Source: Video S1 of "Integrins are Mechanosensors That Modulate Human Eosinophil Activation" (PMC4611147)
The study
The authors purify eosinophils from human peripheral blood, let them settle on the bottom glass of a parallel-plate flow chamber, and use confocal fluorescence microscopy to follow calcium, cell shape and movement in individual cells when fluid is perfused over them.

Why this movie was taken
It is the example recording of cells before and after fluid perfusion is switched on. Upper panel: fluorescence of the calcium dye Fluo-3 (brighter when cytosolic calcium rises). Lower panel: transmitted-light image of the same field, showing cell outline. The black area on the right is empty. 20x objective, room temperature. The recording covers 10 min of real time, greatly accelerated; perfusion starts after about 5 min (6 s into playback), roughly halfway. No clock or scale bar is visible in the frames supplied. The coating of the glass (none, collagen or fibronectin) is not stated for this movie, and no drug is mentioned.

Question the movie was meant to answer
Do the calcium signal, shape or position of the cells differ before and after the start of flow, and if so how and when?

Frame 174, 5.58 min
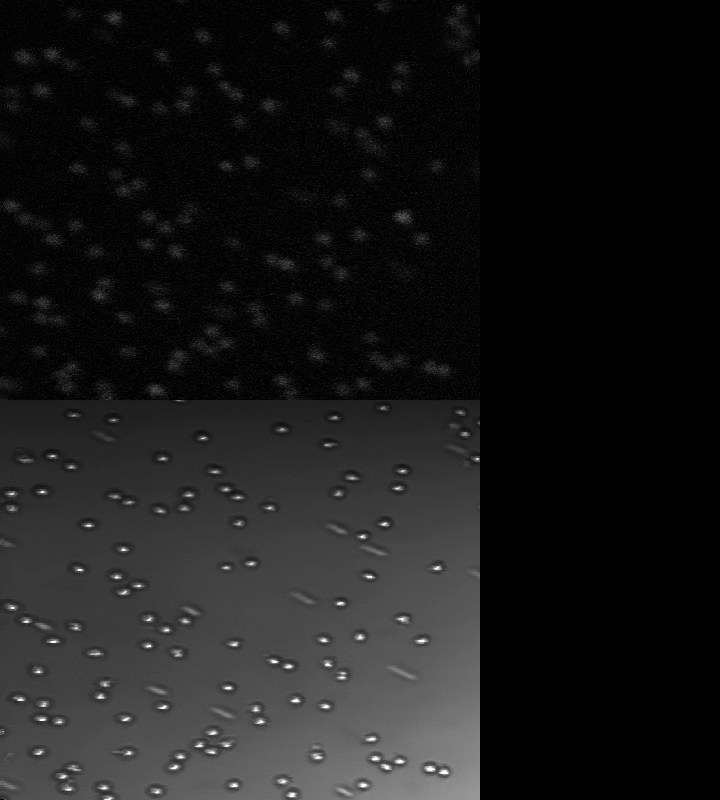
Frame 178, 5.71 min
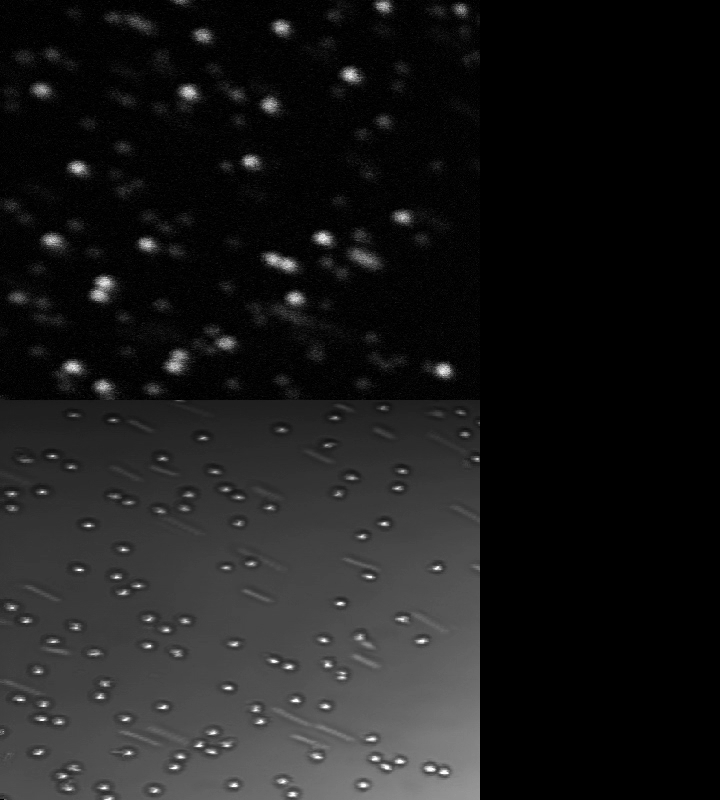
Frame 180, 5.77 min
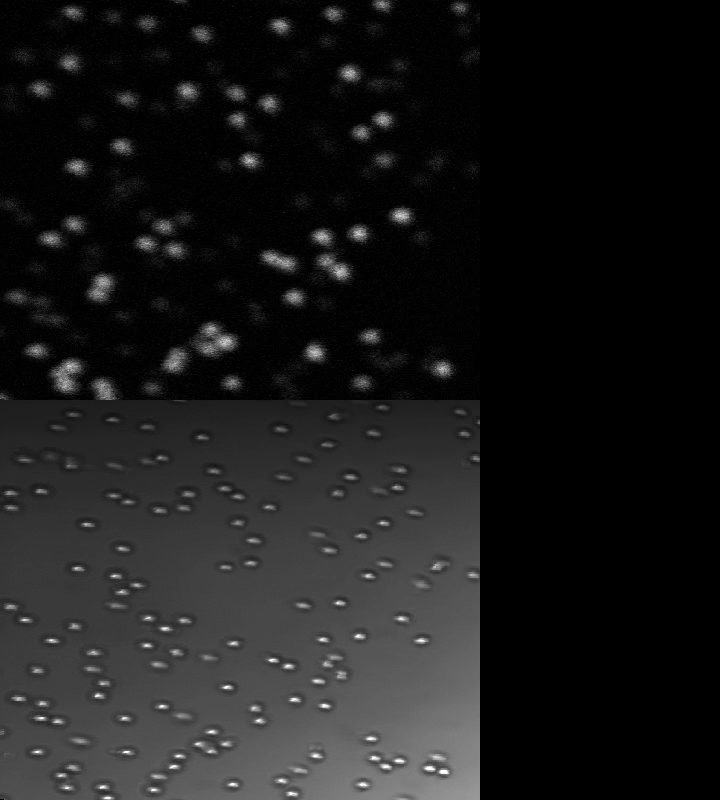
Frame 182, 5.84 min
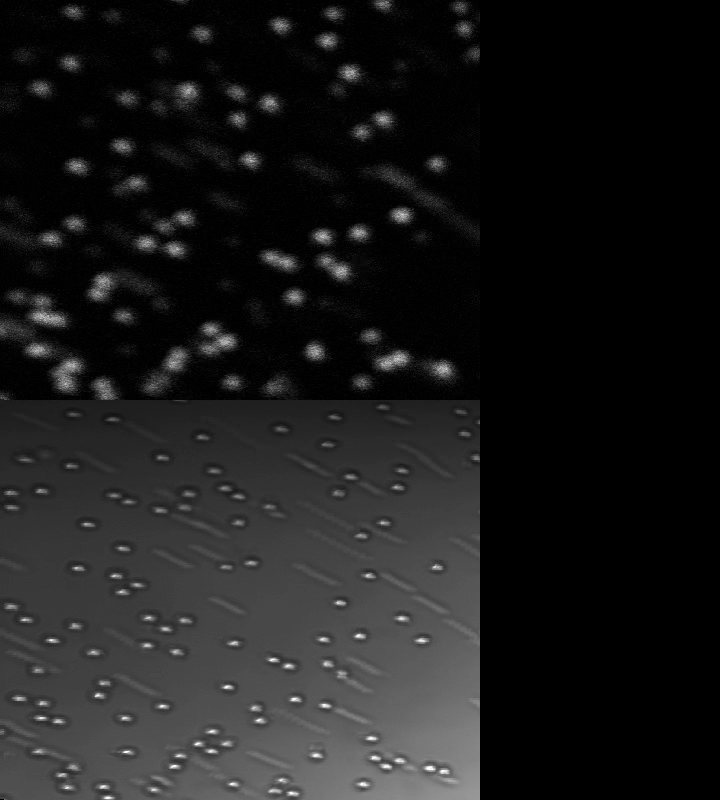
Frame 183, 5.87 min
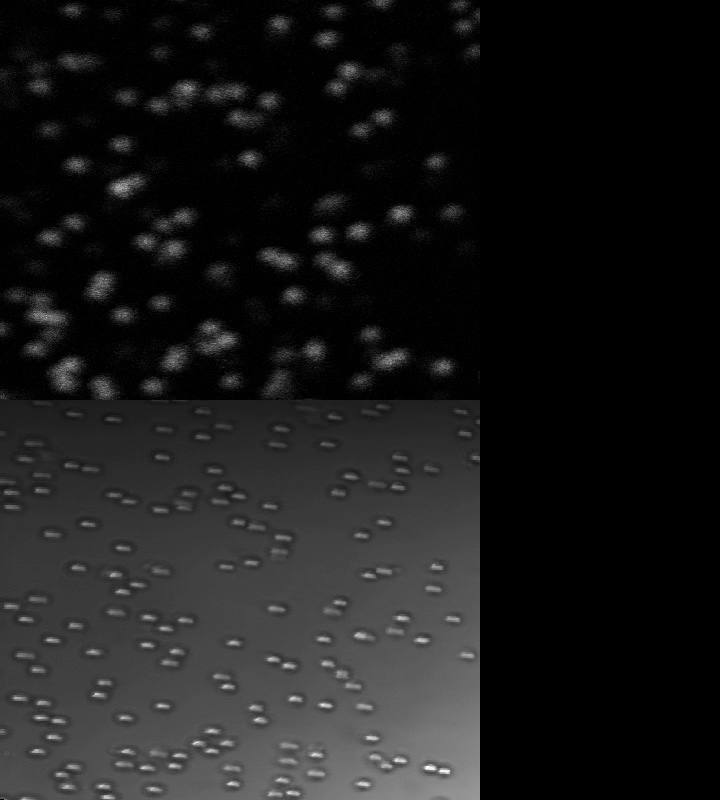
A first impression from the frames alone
A transient fluorescent haze precedes the calcium rises and is gone as they spread. Seen: the cell-free background is dark at 5.13 min, raised at 5.42 and 5.58 min, and dark again by 5.77 min. The first calcium rises start at about 5.61 min. The notes record the haze but not that it is a passing episode bracketing onset. Inference: a slug of different fluid (leaked dye, cell-released material or perfusate front) may cross the chamber, so the roughly 33 s lag could partly be delivery or mixing time for a soluble trigger rather than mechanical build-up. Gain, stray light or focus could also raise the background.

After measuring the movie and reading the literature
Passing fluorescent haze precedes the eosinophils' calcium flash
In this one movie, when flow is switched on the fluid around the eosinophils glows faintly for about 27 seconds and the cells' calcium begins to rise as the glow fades, which suggests, without proving, that their fluid was being replaced while they waited to fire.

No control here can show what causes the delay: there is one movie, no tracer, no cell-free run and no recirculated medium. What can be shown is a sequence.

When flow starts over these eosinophils, the Fluo-3 background glows briefly. Cell-free areas sit at 1.09 grey levels for five minutes, climb within about four frames of sustained streaming to roughly 4.4, and pass back through half height at frame 180; the episode is 27 s wide and nothing like it occurs elsewhere. The first reader was right, except that it is only half gone at 5.77 min and clears well before spreading.

Common artefacts do poorly. The signal adds to cells and fluid alike, unlike gain. Focus-matched frames differ more than fourfold, although haze and focus do partly correlate (rho 0.60). It is flat around cells and mostly gone while drifting cells remain plentiful. It carries no mains stripes. A steady lamp or offset step is unlikely but not excluded. The likeliest source, by inference, is upstream fluid passing through and being replaced by darker perfusate, though no front is resolved.

Calcium follows. By frame 174, 0 of 76 cells have risen; by frame 180, 27-37 have, depending on threshold, and 68-71 rise eventually. Median onset lies between frames 180 and 186, so the match to the trailing edge is loose, and a focus jump may inflate the burst at 186.

The paper calls shear immediate because debris moves at once, and assigns the delay to integrin signalling. Fluid exchange in the same interval is a second candidate. Its latencies multiply by flow rate to 312, 238 and 293 uL, near a fixed volume; but the cells number 11, 1 and 10, and an accumulated mechanical dose predicts the same.

Evidence favours mechanics for the lag. RGD on fibronectin and CDP-323 reduce the response, although RGD up to 50 uM does not on collagen. Ryanodine nearly doubles latency, about two minutes to peak persists at high shear in another chamber, and neutrophils show force-shortened delays. I give delivery about 20%.

All main figures and Figure S1 were opened, and neither they nor the text mention the haze. Shear confounded with fluid replacement is an established concern, so this is a new case of a known kind. Recirculating chamber medium, or adding inert dye while varying dead volume at constant shear, would decide: a lag that follows volume supports delivery, an unchanged lag refutes it.

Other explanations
These concern two separate questions.
CAUSE OF THE LAG. (1) Integrin or other mechanical signalling delay, haze a bystander: about 65%. For: RGD on fibronectin and CDP-323 reduce the response; neutrophils on P-selectin show 75-100 s delays shortened by force; ryanodine lengthens latency. Against: a latency x flow product near constant fits delivery, but fits an accumulated mechanical dose equally; RGD up to 50 uM does not reduce the response on collagen, so the fibronectin route is not universal. (2) Slow ramp of flow: about 10%. Median streak length shows no steady growth over frames 164-196 (22-46 px, oscillating), which argues against it, though cells were not tracked individually. (3) Soluble delivery or washout: about 20%. Remainder: other.
CAUSE OF THE HAZE. (1) Fluid slug about 75%. (2) Detector offset or stray light about 8%: transmitted level unchanged and no mains stripes, but a steady lamp or offset step remains possible. (3) Out-of-focus glow from drifting cells about 8%: streaks stay plentiful at 182-190 while the haze is nearly gone. (4) Focus shift about 4%: matched frames differ about 4.5-fold, though haze and focus partly correlate. (5) Release by cells in view about 3%: haze precedes rises by about 20 s and is flat around cells. (6) Gain under 2%: additive.

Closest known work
NEAREST: PMC4611147 (source, opened): same movie and flow-rate-dependent delay. New here: the transient haze and its timing against onset; the delivery reading of the published latencies.
PMC7829934 (follow-up, passages opened): same response in a commercial 125 um chamber at 37.5 dyn/cm2, peak about 2 min, ryanodine nearly doubles latency; no tracer or conditioned-medium control in the passages read.
PMC5291781 (passages opened): neutrophils on P-selectin have delayed calcium bursts shortened by force; different cell and ligand; supports the mechanical rival.
PMC8912726 (passages opened): separates shear from replacement of extracellular factors and finds both act, on fibroblast quiescence rather than calcium. Same kind of confound.
PMC6190056 (passages opened): device combining shear and ATP signals for endothelial calcium; same kind of confound, no haze.
PMC5260098, PMC10135767, PMC11429562 (search entries only, not opened): flow calcium in HL-60 and RPMI 8226; Piezo1 in an eosinophil line.
Seven searches returned no report of this haze or of delivery explaining the eosinophil response; openly licensed titles and abstracts only.

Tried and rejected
Rejected as explanations of the haze: gain, focus (matched frames), glow or leak around resident cells, mains-light stripes (with an injected positive control), duplicated frames.
Nulls and adverse results: no moving front; no downstream order of onset - a front may cross the field within one frame, so these neither support nor exclude delivery; haze-focus correlation rho 0.60; median onset moves from frame 180 to 186 with stricter thresholds, so the match to haze half height is loose. Drifting cells are dim to about frame 178 with a first bright one at 179, sharing the attached cells' clock; this separates no hypotheses. A check failed on mismatched panel sizes and was replaced by a check. Row spectra in a check were inconclusive and were replaced by a check.

